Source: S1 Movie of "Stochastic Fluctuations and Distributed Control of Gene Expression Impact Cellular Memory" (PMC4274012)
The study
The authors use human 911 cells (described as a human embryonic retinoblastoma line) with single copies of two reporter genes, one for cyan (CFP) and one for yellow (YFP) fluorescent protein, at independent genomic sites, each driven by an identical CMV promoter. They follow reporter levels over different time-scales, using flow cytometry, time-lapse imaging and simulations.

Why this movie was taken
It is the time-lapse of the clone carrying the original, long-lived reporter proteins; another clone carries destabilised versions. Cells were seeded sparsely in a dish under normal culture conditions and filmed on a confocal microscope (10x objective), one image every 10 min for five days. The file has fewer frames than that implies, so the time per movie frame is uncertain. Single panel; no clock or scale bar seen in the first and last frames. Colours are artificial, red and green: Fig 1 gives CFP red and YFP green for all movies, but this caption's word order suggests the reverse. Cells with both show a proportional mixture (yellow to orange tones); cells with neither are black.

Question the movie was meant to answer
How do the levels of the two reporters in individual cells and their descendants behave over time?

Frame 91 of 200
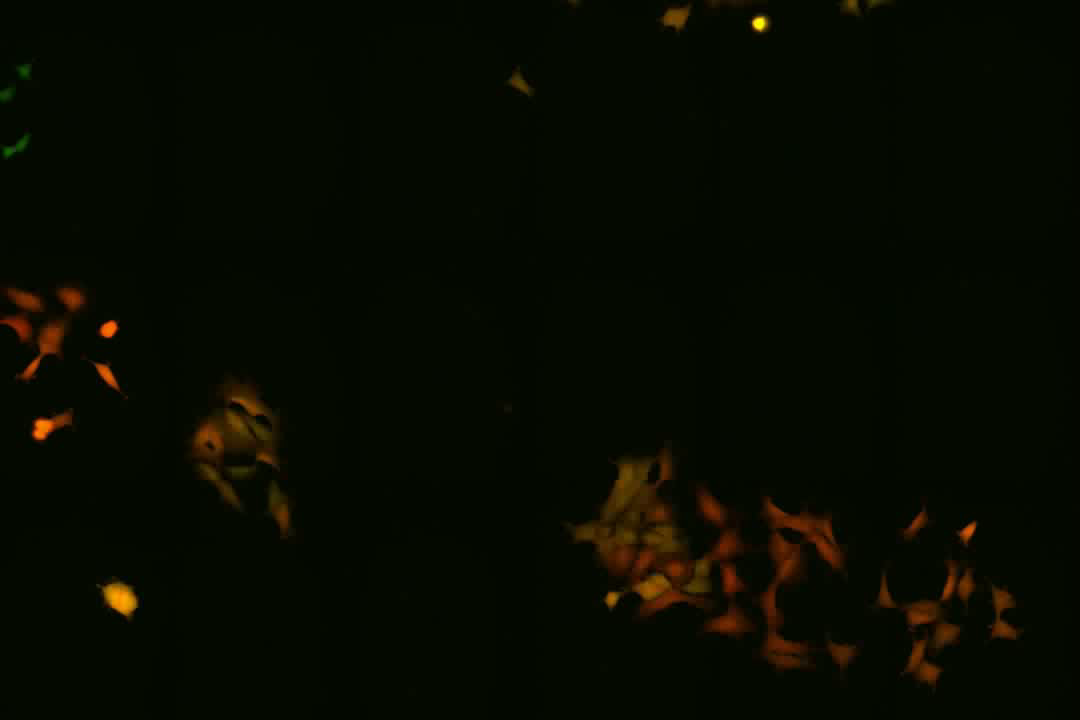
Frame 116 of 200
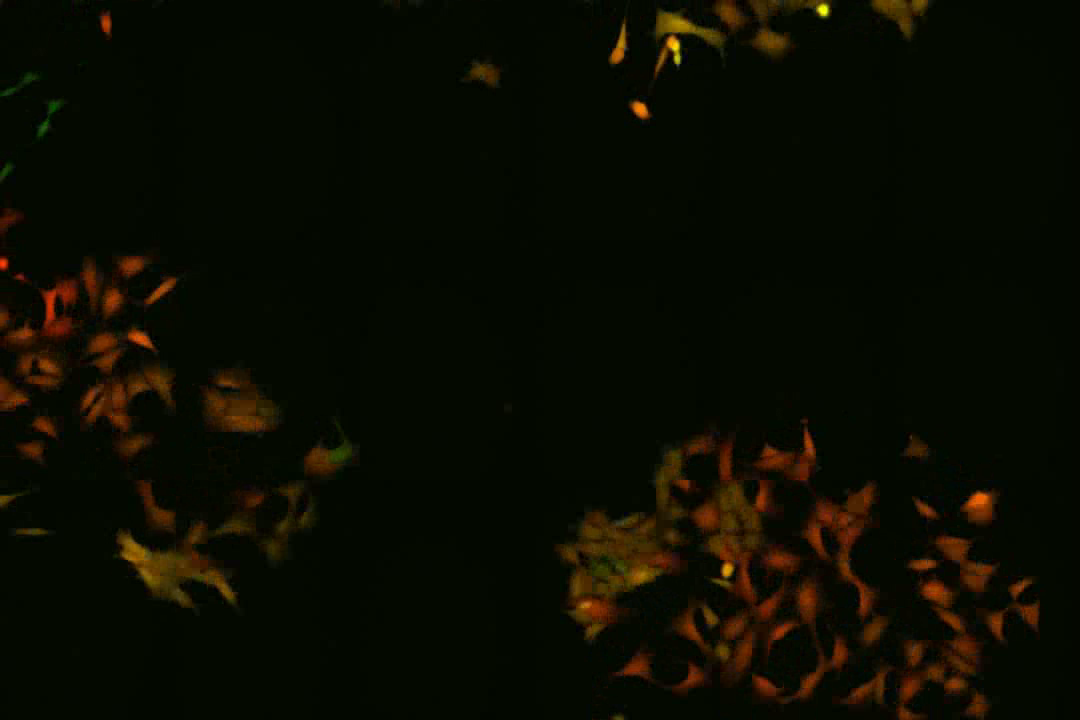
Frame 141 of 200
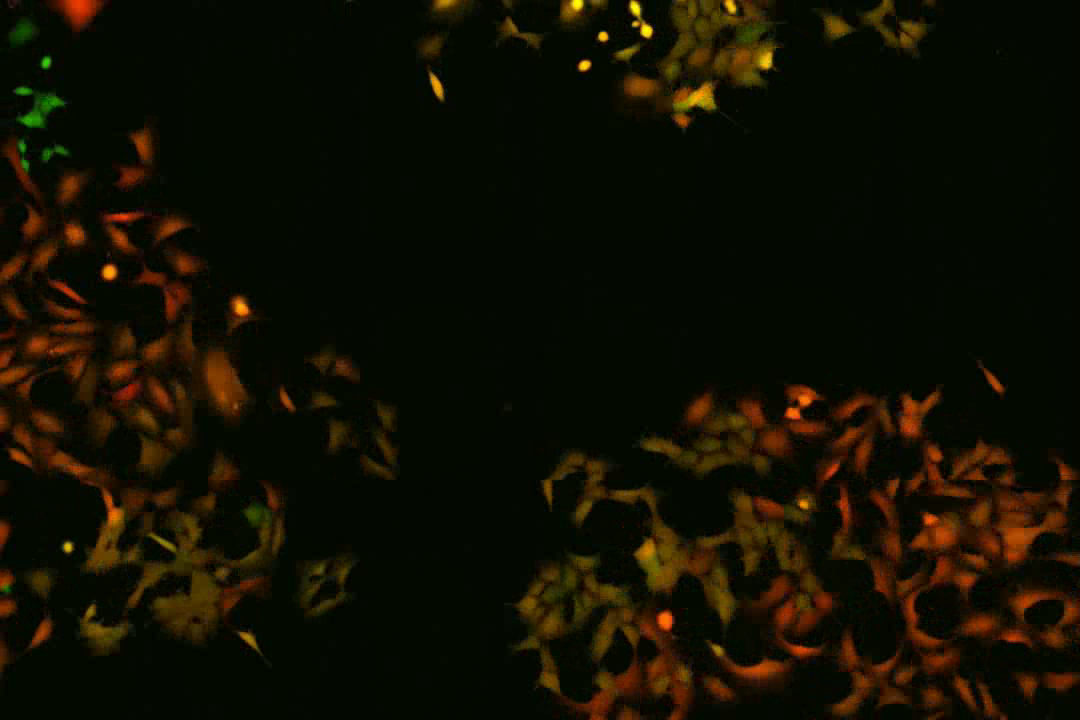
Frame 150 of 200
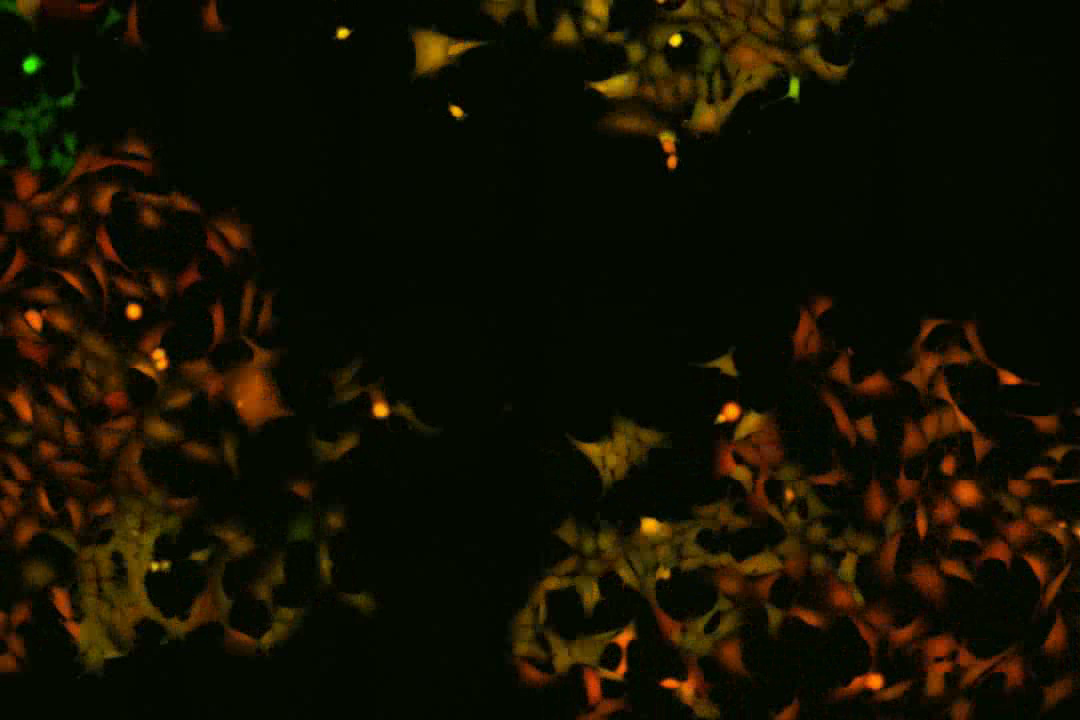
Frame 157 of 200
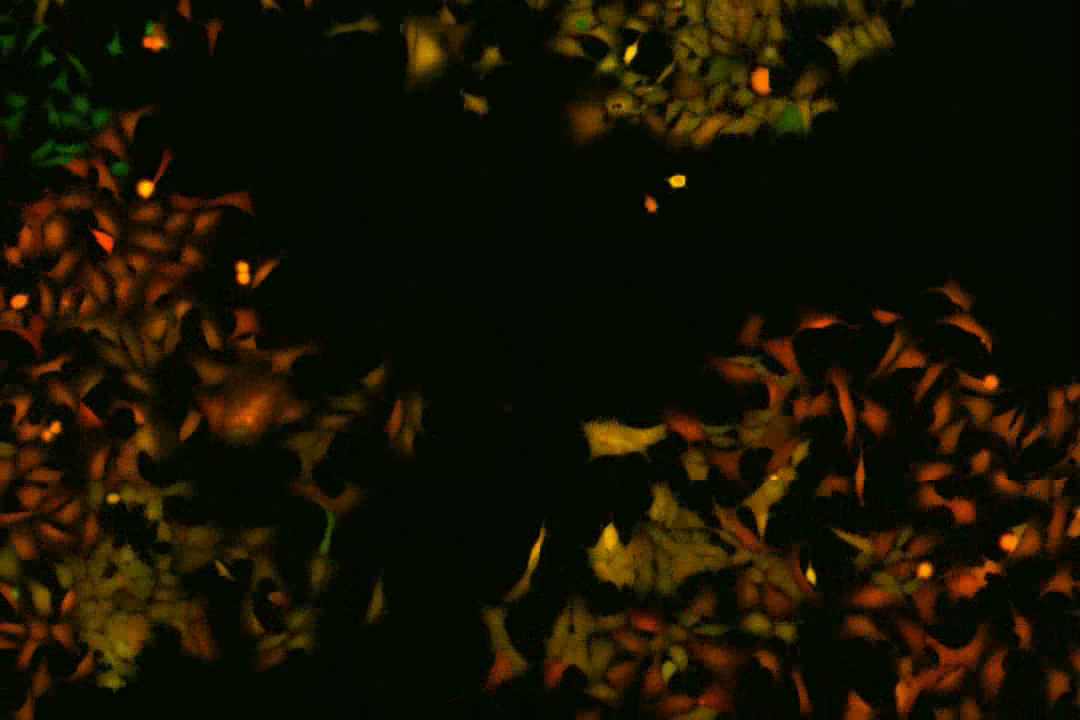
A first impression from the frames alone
Cells that depart from their clone's reporter ratio barely multiply, unlike the single-reporter lineage. Seen: the centre-left shifted cell is picked up as one biased cell from about frame 109 to 194, and the top-clone margin cell stays one broad patch from about frame 154 to 200, while the area of their clones grew several-fold. The oppositely skewed pair is still a small compact patch at the end. The single-reporter group expanded over the same time, so having one dominant reporter does not itself block growth. Inference: the ratio shift may accompany slowed cycling, a stressed state or polyploidy. Alternatively, only non-dividing cells stay conspicuous because their protein is not diluted. The notes treat these cells as locus-state changes and do not link them to proliferation.

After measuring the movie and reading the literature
Some colour-shifted cells stop dividing; others divide
Of five tracked cells whose reporter ratio differs from that of their clone, two did not divide for more than two ordinary cycles but three did divide, so a shifted ratio does not by itself mean slow growth.

The claim needs a matched division rate for ordinary neighbours and an unbiased set of shifted cells. Neither could be obtained from the dense, compressed late frames. What can be done is to track individual cells, and the count goes against the general claim: 2 of 5 hand-picked shifted cells do not divide, and 3 of 5 do.

Human 911 cells carrying two reporters usually pass their red/green ratio to their daughters. In an isolated early clone, mitoses come about 22 frames apart, and the lit area of the whole field doubles about every 25 frames up to frame 140.

Two of the reader's cells hold. The green cell beside the centre-left clone stays single for the 80 measured frames, about 3.6 early cycles, its signal neither growing nor lastingly halving. It rounds once at frame 180 and re-spreads as one cell; its fate after frame 193 is unclear. The green cell at the top clone's margin stays single for about 54 frames while its green signal doubles and its area peaks at twice the start.

The rest does not hold. The red pair arises by division of an already red cell, whose red signal splits 44k and 54k. The green cell beside it rounds at frames 164-166 and is two green cells at 167. A red cell in the yellow patch shows a mitotic figure at frame 128, and its daughters appear to enter mitosis one cycle later. The authors' Fig. 5 shows a lineage losing YFP while it divides. The single-reporter group expands, partly by cells entering the field.

Some results lean the other way. The red pair is not seen to divide again for 41 frames, nor the green daughters for 33. These may reflect crowding, which I could not separate from the shift.

My reading is selection: an undivided shifted cell stays a bright patch that the eye follows. That is inference; an outlier survey finds dozens of shifted patches per frame but gives no division rate. Non-dividing cells in untreated cultures are known.

Arrest first may contribute in one cell. Without dilution, longer-lived YFP should gain at most about 0.4 log2, calculated from published half-lives; the margin cell gains about 0.35, with a higher peak. It was already far from its clone, however, and the centre-left cell hardly drifts. Polyploidy and chromosome loss are untested without a nuclear marker.

Fig. 3 prints several of these cells without comment, and the paper says cycle length adds to heterogeneity. What remains is a description of two undivided cells. The second movie cannot test it.

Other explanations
1. Arrest first, shift second (about 30% as a contributor in B; under 10% as the general cause). Without dilution the longer-lived protein gains. From the paper's half-lives (YFP 43 h, CFP 29.5 h) I calculate at most about 0.35-0.4 log2 towards YFP for a 17 h cycle, assuming green is YFP (Fig. 1) and a linear display. For: B's hue ends about 0.35 higher (peak 0.7 higher). Against: A and B were already about 1.5 and 0.95 log2 from their surroundings at first measurement; A hardly drifts; C shifts the opposite way.

2. Shift causes or marks slowed cycling (about 15%). For: A, B, pair C after f159, D's daughters after f167. Against: C, D and E divide while shifted, E's daughters round up on schedule, Fig. 5 lineage, single-reporter group.

3. Mis-segregation of a reporter-bearing chromosome with arrest (about 10%). For: large B and C. Against: no DNA marker; A does not grow; C, D and E divide.

4. Polyploidy, binucleation, slipped mitosis or fusion (about 25% for B, C or A singly). For: B and C gain signal without dividing; A rounds once at f180 and re-spreads as one cell. Against: nuclei are not resolved; A gains no signal. Large clone-coloured cells suggest size and ratio separate (by eye).

5. Artefact (under 5% for A and B as single shifted cells). Frame differences show no exact repeat or jump. The green margin cell, red pair and green neighbour also appear in the sharper Fig. 3 snapshot. Compression does blur small daughters and A's end.

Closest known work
Nearest opened: PMC8703172 (passages). Untreated 3T3 and PC3 cells enter spontaneous quiescence, some with no division for 20 h or more while reporters accumulate, and sister cells can differ. Same: non-dividing cells in an ordinary culture. Differs: cell-cycle reporters, other cell types, no two-locus ratio. PMC4274012 (source, opened): ratio drift, silencing in dividing lineages, cycle length as a source of heterogeneity; does not discuss these cells. PMC13267767 (opened, passages): non-proliferative HCT116 lineages after induced genome doubling, with chromosome loss; relevant only to rivals 3 and 4. PMC2793030 (abstract opening only): intraclonal expression heterogeneity in CHO cells. Left as new: only that two ratio-shifted 911 cells went undivided, a case description. No paper linking a two-colour ratio shift to non-division turned up in 8 searches (35 give seven result lists that I can cite), a limited search.

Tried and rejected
Automatic hue tracking of A failed from about f134-136, when the cell moved and dimmed, and was unreliable before f103; replaced with hand waypoints and local segmentation. A whole-frame survey of hue outliers was dominated by clone borders and gave no division rate. Matched neighbour tracking was not feasible late in the movie; the early isolated clone and whole-field area were used instead. Large orange and yellow clone-coloured cells were viewed as non-shifted, non-dividing controls, but their identity could not be held through every frame, so they are only suggestive. A bottom-left green group grows from about one to several cells at f174-f196, but entry from the edge cannot be excluded, so it was not counted. D's division was uncertain in the first pass and was confirmed by a close-up of every frame.

